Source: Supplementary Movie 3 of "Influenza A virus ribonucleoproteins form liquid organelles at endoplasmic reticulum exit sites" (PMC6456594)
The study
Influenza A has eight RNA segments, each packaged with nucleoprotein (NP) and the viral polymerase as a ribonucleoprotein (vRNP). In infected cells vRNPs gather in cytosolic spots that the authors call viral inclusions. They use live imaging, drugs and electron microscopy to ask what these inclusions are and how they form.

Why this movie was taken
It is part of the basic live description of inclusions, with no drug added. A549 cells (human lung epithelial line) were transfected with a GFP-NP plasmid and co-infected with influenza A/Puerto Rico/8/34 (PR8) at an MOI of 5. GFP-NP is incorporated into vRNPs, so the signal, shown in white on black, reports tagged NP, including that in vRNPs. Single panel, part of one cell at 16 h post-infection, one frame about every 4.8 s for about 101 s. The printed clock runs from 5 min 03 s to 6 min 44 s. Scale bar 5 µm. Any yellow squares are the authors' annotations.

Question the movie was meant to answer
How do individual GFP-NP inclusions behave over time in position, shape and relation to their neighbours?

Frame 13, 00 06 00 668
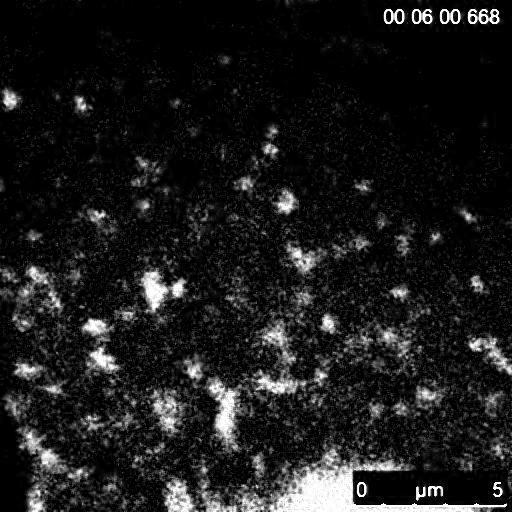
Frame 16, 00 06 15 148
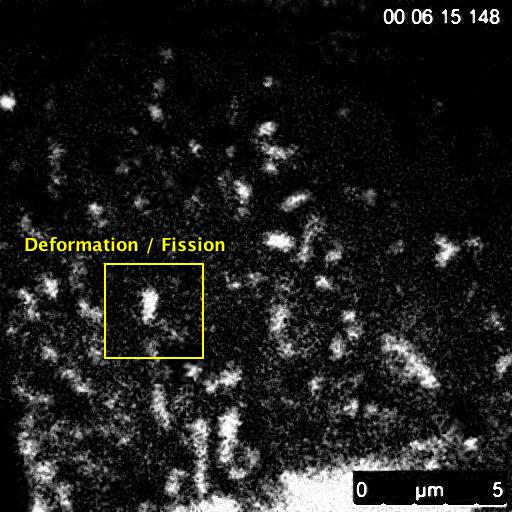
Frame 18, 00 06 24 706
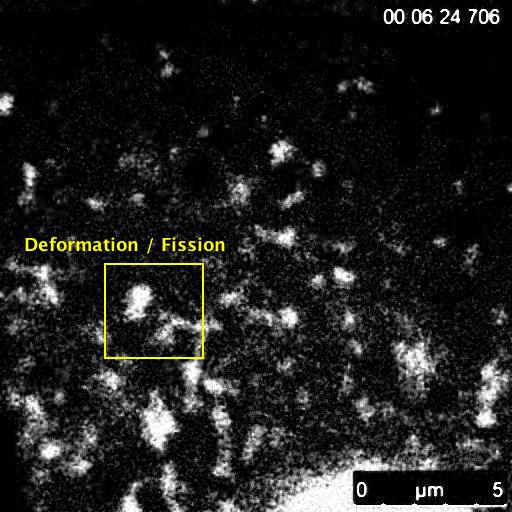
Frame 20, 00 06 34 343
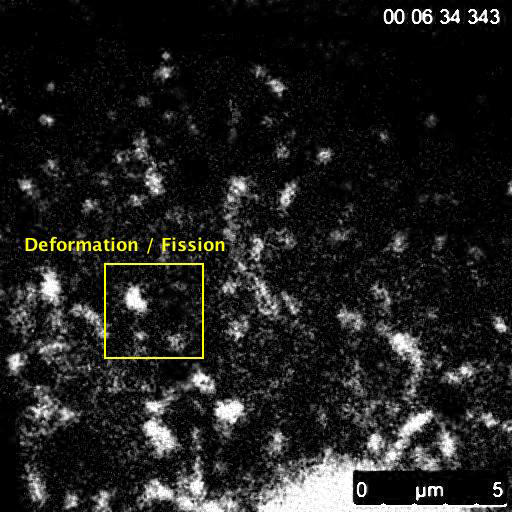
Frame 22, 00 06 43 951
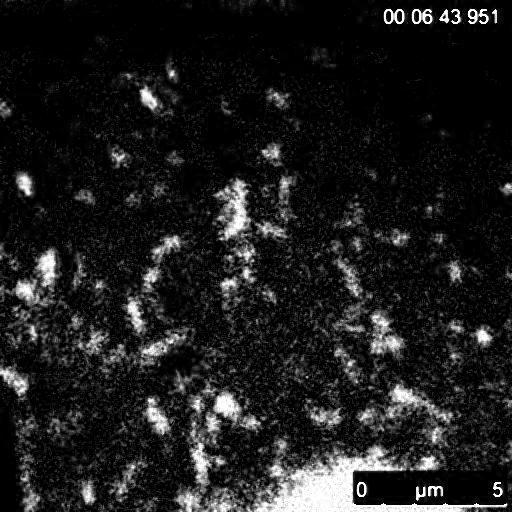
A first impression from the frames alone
One inclusion seems to pass from rod to cloud and back to a compact body without leaving its place. Seen: a bright slanted rod (16) bends into an arch (17), becomes a broad hazy patch (18), is a bright compact oblong in nearly the same place (19), then an elongated, tailed body (20). The notes treated these as separate episodes, but the shared position suggests one inclusion cycling over about 20 s. Inference: dispersal may be reversible, with vRNPs or Rab11 vesicles staying tethered while they spread. A simple droplet that dissolved would not be expected to re-form in the same spot within 5 s, whereas a tethered vesicle cluster that loosens and tightens could. The first large inclusion differs: it spread into a cloud at frame 15 and did not visibly re-form. Identity between frames is unproven, and defocus could mimic the cloud.

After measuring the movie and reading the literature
Flu inclusion changes shape without truly dispersing
In one cell, one bright patch of tagged flu nucleoprotein changed from rod to arch to broad patch to compact body within about 20 seconds in one place, but its area and brightness show reshaping, and one brief compact frame, and not dissolving and re-forming.

Influenza ribonucleoproteins gather in inclusions that the source paper describes as liquid. The first reader saw one large GFP-NP inclusion pass from rod to arch to cloud to compact body to tailed body, and proposed that it dispersed and re-formed while its vesicles stayed tethered. The case is one inclusion in one cell. The cause is untested: there is no Rab11 channel, z-stack or faster sampling of this object.

The shapes are real. A large object stays within about 0.4 µm over frames 16-20 with little drift. Large objects coincide by chance at about 3/33 and 2/27 at ten and twelve frames, so five successive frames probably show mostly the same material. Identity remains inferred.

The dispersal is not supported. The patch in frame 18 has the same area (1.93 against 1.91 µm²), signal (203 against 204 k), peak (234 against 236) and density (114 against 115) as the rod in frame 16. It is rounder, with a modest fuzzy margin at a looser threshold. Defocus fits poorly: blurring the frame 19 body to 1.64 µm² would already cut its peak to 185.

What stands out is frame 19, the compact one. Density rises to 146 and returns to 112 at frame 20. Ranking all steps of large objects in this movie, changes as large occur in 9/61 and 8/61 steps at threshold 65, and in 4/44 and 2/44 at threshold 90. That is uncommon and counts against calling it wholly ordinary. But 11.6% of its pixels are clipped, total signal is 15% lower than in 18, and the authors' boxed inclusions reach the same density (147 and 146).

Material is probably exchanged with neighbours: two bodies lie here in frame 15 and separate bodies in frame 21. In Movie 10, at 1.44 s, inclusions visibly bend, join and round up. An automated search for spread-and-recompact cycles gave hits in 2 of 4 other movies, one of them under nocodazole, but it missed the target itself, so it neither supports nor excludes the idea.

Staying in place does not argue against a liquid, because nothing was shown to dissolve. A deformed drop and a vesicle cluster would both look like this.

The source reports fusion, fission, deformability and re-rounding, and Fig. 2e shows another inclusion over the same clock times. Later papers report the same kind of behaviour. This is best read as an unboxed example of the paper's own result; a transient compaction remains possible in this single case.

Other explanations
1. Reversible loosening and tightening of a tethered vesicle cluster (the reader's reading). For: density goes 114, 146, 112 over frames 18-20, a larger change than most steps; EM shows vesicles inside inclusions. Against: the 'cloud' is no less dense than the 'rod', so there is no compact-cloud-compact cycle, only a single compact frame with clipping and 15% less signal. A liquid drop can also deform in place, so staying put does not discriminate. About 12%.

2. Defocus of a compact body in frame 18. Against: blurring frame 19 to only 1.64 µm² cuts its peak to 185 and density to 99; frame 18 has 1.93 µm², 234 and 114, and neighbouring spots are not dimmer (median peak 134 against 123-137 in frames 15-21). Partial out-of-plane movement of a multi-part object, including a part leaving focus at 19, remains possible. About 5% as main cause.

3. Different inclusions succeeding one another. For: only 23/63 large objects have another within 0.6 µm in the next frame. Against: that falls to 3/33 at ten frames and 2/27 at twelve, so a chance run of five is unlikely (8/40 at eight frames and 3/20 at fifteen show the background is not negligible). Partial replacement belongs to the main explanation. About 8% for full replacement.

4. Motion smear or scan averaging producing the fuzzy outline. The Methods passages name a Leica SP5 or spinning disk; I found no dwell time or averaging. Not testable here.

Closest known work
Nearest: PMC6456594 (source; opened): same movie, same kind of event (fusion, fission, deformation, return to a rounded shape); it does not show this inclusion.
PMC10154025 (passages opened): inclusions fuse, divide and relax to a sphere, filmed at 1 s/frame.
PMC10695400 (passages opened): Rab11a inclusions fuse, divide and slide on the ER.
PMC10607852 (passages opened): inclusions fuse, divide and relax; single planes and z-stacks can give contradictory readings.
PMC6946661 (passages opened): Rab11A foci merge into or split from stalled foci; stalled or tethered states.
Left as new: at most a one-frame compaction in one inclusion. In the passages read, none reports an untreated inclusion dispersing and re-forming in place.

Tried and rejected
Dispersal between frames 16 and 18: area, total, density and peak match at threshold 65; a looser threshold shows an 18% larger area at 18 and 32% at 17.
Defocus by simulated blur: rejected as main cause.
Drift or refocus: drift at most 2 px; the sharpness steps coincide with the yellow boxes appearing and disappearing, so they are annotation.
Chance succession: time-lagged occupancy.
'The compaction is typical': partly rejected by ranking all steps.
Automated cycle search in four other movies: few hits, one under nocodazole; misses the target, so uninformative as a negative.
Following the same cell in Movie 24: it shows another cell or view.
Some readings were discarded for merging in segmentation: target at threshold 50 in frames 20-21; boxed inclusions at frames 9, 12 and 18.

